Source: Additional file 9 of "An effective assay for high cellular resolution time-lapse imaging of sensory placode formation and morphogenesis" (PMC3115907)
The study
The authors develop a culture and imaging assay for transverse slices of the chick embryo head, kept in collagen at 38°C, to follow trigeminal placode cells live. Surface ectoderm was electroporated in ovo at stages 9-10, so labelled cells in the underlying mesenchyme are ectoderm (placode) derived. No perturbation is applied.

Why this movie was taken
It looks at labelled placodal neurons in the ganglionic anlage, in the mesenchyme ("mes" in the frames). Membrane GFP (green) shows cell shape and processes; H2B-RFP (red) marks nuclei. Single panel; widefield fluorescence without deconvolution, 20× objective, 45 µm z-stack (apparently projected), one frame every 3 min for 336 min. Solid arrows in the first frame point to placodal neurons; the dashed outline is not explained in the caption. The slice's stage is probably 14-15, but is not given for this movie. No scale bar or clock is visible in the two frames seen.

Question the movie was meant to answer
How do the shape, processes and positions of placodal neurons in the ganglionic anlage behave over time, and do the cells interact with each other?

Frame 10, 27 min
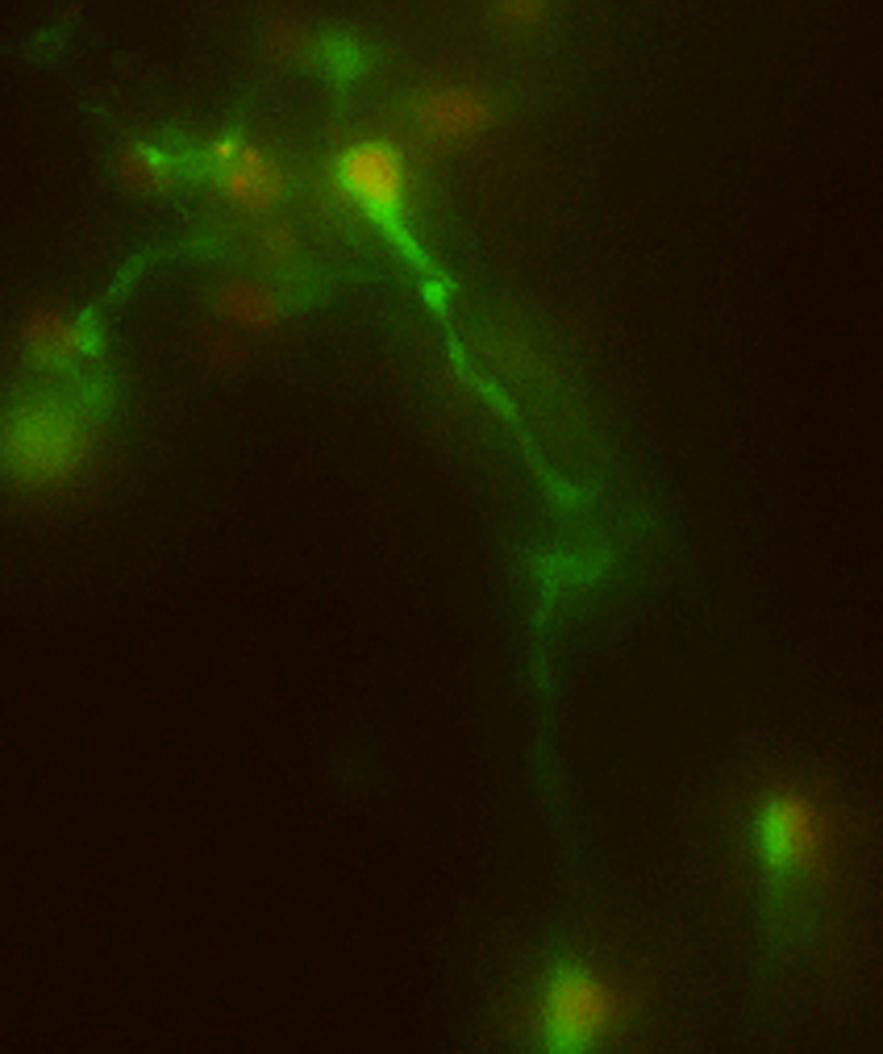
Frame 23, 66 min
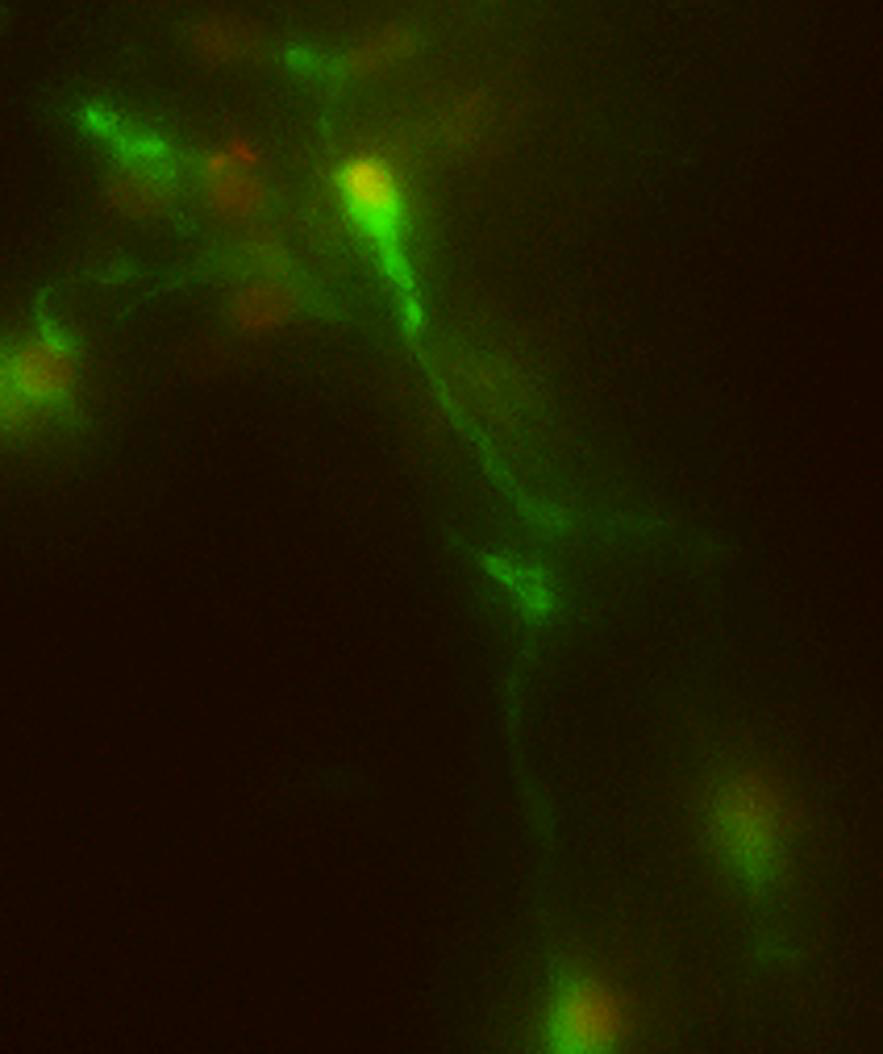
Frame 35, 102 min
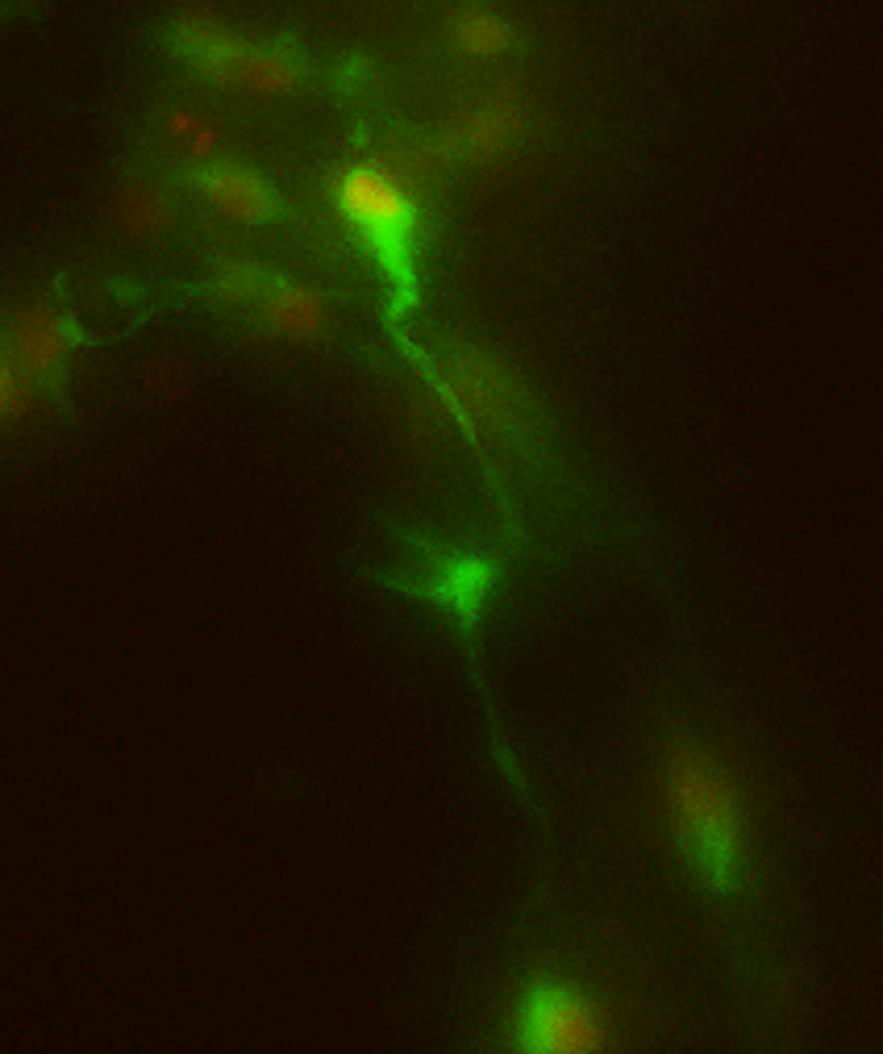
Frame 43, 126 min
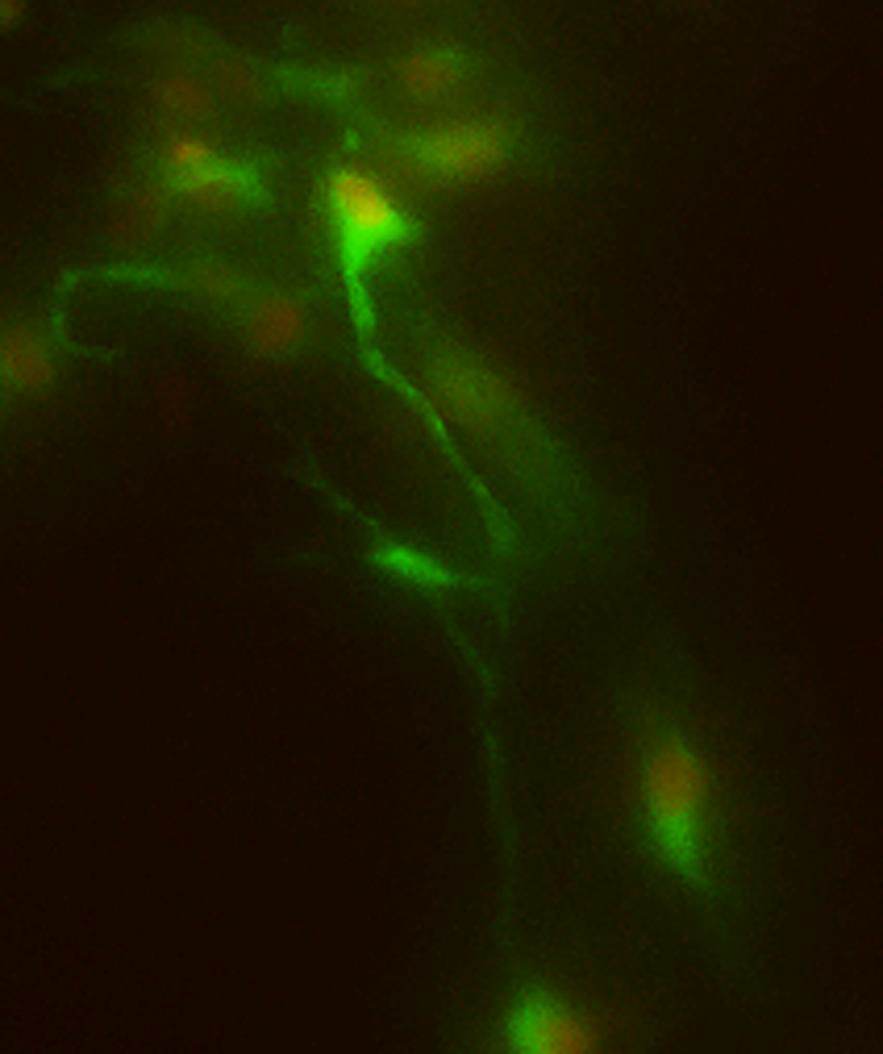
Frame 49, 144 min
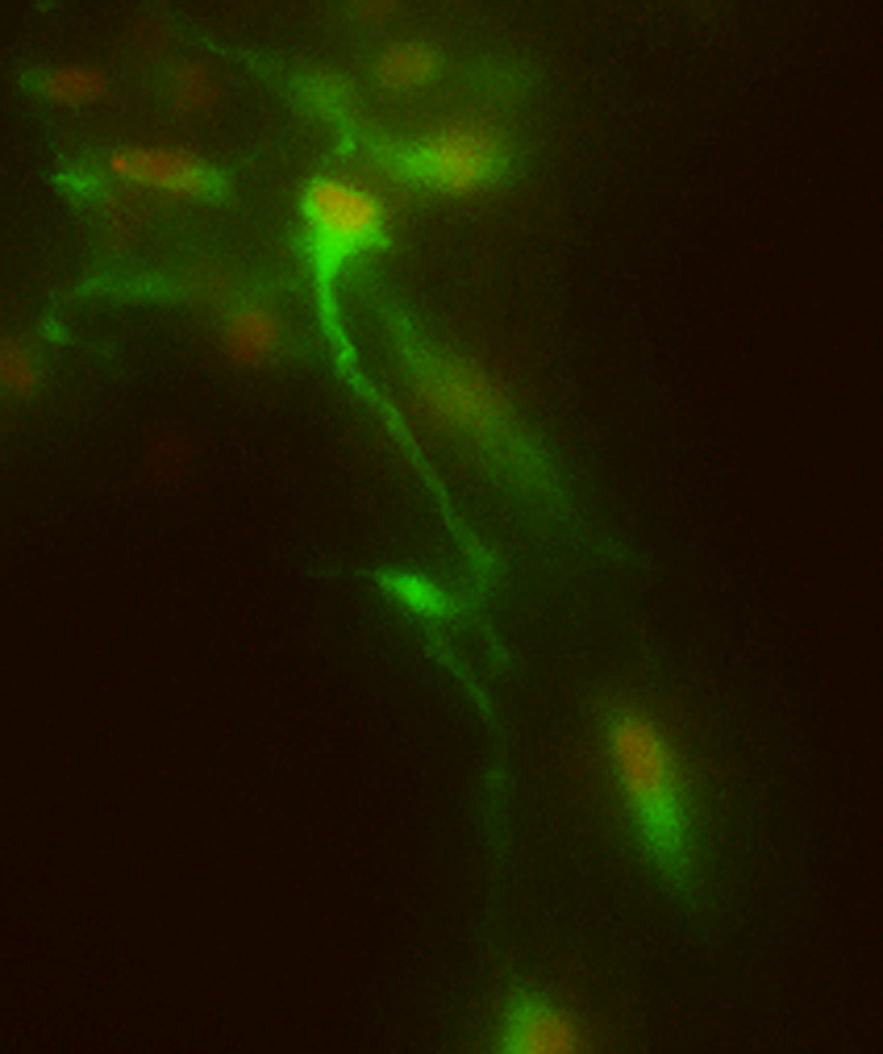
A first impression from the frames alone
A neuron moves nucleus-first toward the cluster against its own membrane-rich pole, then reverses and leaves in steps along that pole. Seen: from about 27 to 150 min the nucleus nears the cluster by about three nuclear diameters, while the bright and lower neurons keep their spacing. From at least 102 min the thick membrane-rich pole already faces away from the cluster. The cell then drifts back and moves off in discrete steps (about 237-246, 255-264, 273-285 and 318-330 min). Established: nuclei of migrating neurons usually step into a leading process. Inference: the inward phase is not ordinary leading-process migration. It may be passive towing by the thin cluster-side strand, or a rear-directed nuclear pull, replaced by active nucleokinesis once the tether slackens or the motor polarity sets.

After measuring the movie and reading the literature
One young head neuron reverses, still trailing a strand
One two-ended chick sensory neuron drifted sideways, moved briefly nucleus-first toward its ganglion, reversed at about 150 minutes and left unevenly along its other arm, with a thin arm still stretched out on the ganglion side; the cause was not tested.

What is missing comes first. This is one reversal in one cell. No force, centrosome or 3D data exist, the tissue-flow measurement failed its control, and no other opened movie shows a clear repeat (0 of 3, a weak test). The cause is untested.

The ganglion being built here is a loose chain of placodal neurons. Beside it lies one spindle-shaped neuron that the authors do not discuss. The first reader said it moved nucleus-first toward the cluster against its own membrane-rich pole, then turned and left in steps.

The journey is real. Between 24 and 144 min the nucleus came 155 px (3.4 nuclear diameters) closer to the bright neuron while the spacing of the two reference neurons hardly changed. It turned at 147-150 min, and six tracking variants agree.

The inward phase was misdescribed. Until about 102 min the motion was mostly off the cell's long axis (median 48-61 degrees, wide range) while the cell came into focus. Neither a strand pull nor a nuclear motor along the cell explains this; tissue movement, depth motion or unseen crawling might. Only 102-150 min is axial, about 1.3-1.4 nuclear diameters, and only after subtracting shared drift. The cell is also not one-ended: a blurred cluster-side process shows from about an hour and a thin strand from about 100 min. The nucleus thus moved toward an existing thin process with the thick cytoplasm behind, compatible with ordinary leading-process migration.

The exit is uneven, but "discrete steps" is too strong. Bursts beat smooth motion at the measured noise, only narrowly if noise is 5 px, and the early sideways phase is equally uneven.

Slackening of a tether at the turn is not seen. The strand path is nearly straight at 198-258 min (path/chord 1.03-1.06) and by eye still trails at 285-300 min, as separation from the middle cell grows from 419 to 621 px. Before 150 min the strand is too faint to test for tension, so a tug-of-war remains possible.

The source paper shows the cell in three panels of Fig. 3B without comment, and already reports bipolar cells, processes both ways and speed over three times net velocity. PMC5561127 describes placodal neuron bodies withdrawing from anchored axon tips. What remains new is this cell's timed reversal and the orientation of its thick pole.

My judgement: a genuine single reversal of modest interest. Strand cutting with centrosome imaging at 100-150 min would decide whether any of the inward run was towing.

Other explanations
(a) Passive towing by the cluster-side strand in the axial phase, then escape: about 20%. For: motion is along the axis at 102-150 min, just after the strand becomes visible; by eye it meets processes of the chain and the middle spindle cell. Against: it does not explain the off-axis motion before 102 min. Slackening at the turn is not seen: least-cost path/chord is 1.18-1.32 at 108-138 min, 1.10 at 153 and 1.03-1.06 at 198-258. Limits: before 150 min the ridge is barely above background (2.0-5.0 against 1.5-3.4), so tautness in the inward phase is untested; the background path can snap to real cells, and ridge contrast after about 240 min does not exceed it. Strand contrast was 4-6 at 138-180 and 21 at 180-210 min, partly perhaps focus or overlap with the middle cell's process. Separation from the middle cell grows from 419 (165 min) to 621 px (285 min).
(b) Local tissue flow or depth motion: about 20% for the whole event, over half for much of 27-102 min. For: off-axis motion, change of focus, shared leftward drift, raw 102-150 min motion 37 degrees off axis. Against: the two reference neurons do not share the reversal. Neighbouring unlabelled mesenchyme could not be tracked.
(c) Rear-directed nuclear pull with cell ends fixed: about 4%. By eye the green pole moves along with the nucleus.
(d) Splice, display or bleed-through artefact: about 1%. No frame jump after the annotated first frame; result stable to bleed-through correction.

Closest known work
Nearest opened: PMC3115907 (source). Same movie and cell type; bipolar form, processes both ways, speed over three times net velocity. What is left: the timed reversal of this one cell, with its thick pole facing away during the short inward run and a strand still trailing on exit.
PMC5561127 (opened by passages): zebrafish olfactory placode cell bodies move passively away from tethered axon tips, shown by perturbation and ablation. Same: a placodal neuron body withdrawing from an attached process. Differs: many cells, no reversal described in the passages read, mechanism tested.
PMC7642122 (opened by passages): cortical interneuron nucleokinesis; under JNK inhibition the centrosome goes to the trailing process while the body advances. Same: a soma can advance with machinery behind. Differs: drug-induced, brain interneurons, no reversal in the passages read.
PMC10651105 (opened by passages): zebrafish otic neuroblasts make and break contacts; no such reversal in the passages read.
PMC7490296 (not opened; abstract): saltatory migration forces. PMC3972233 (not opened; abstract): nuclei or whole glioma cells oscillate when forced into a bipolar shape.

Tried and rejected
Phase-correlation tissue drift in S7 failed a synthetic-shift control. Template matching of this field into S7 gave no consistent scale. The bright-neuron track jumps cells after about 255 min and the automated green-pole track is lost after about 260 min, so late values use the lower neuron. Cell-axis fits fail in isolated frames (frame 89); medians used. The strand background control in a check can route along real cells and is weak. My earlier claim of clear stepping was narrowed after a check, and I no longer call the sideways phase uniform. Searches for chick placodal reversals found no direct match; title-and-abstract searches cannot establish absence.

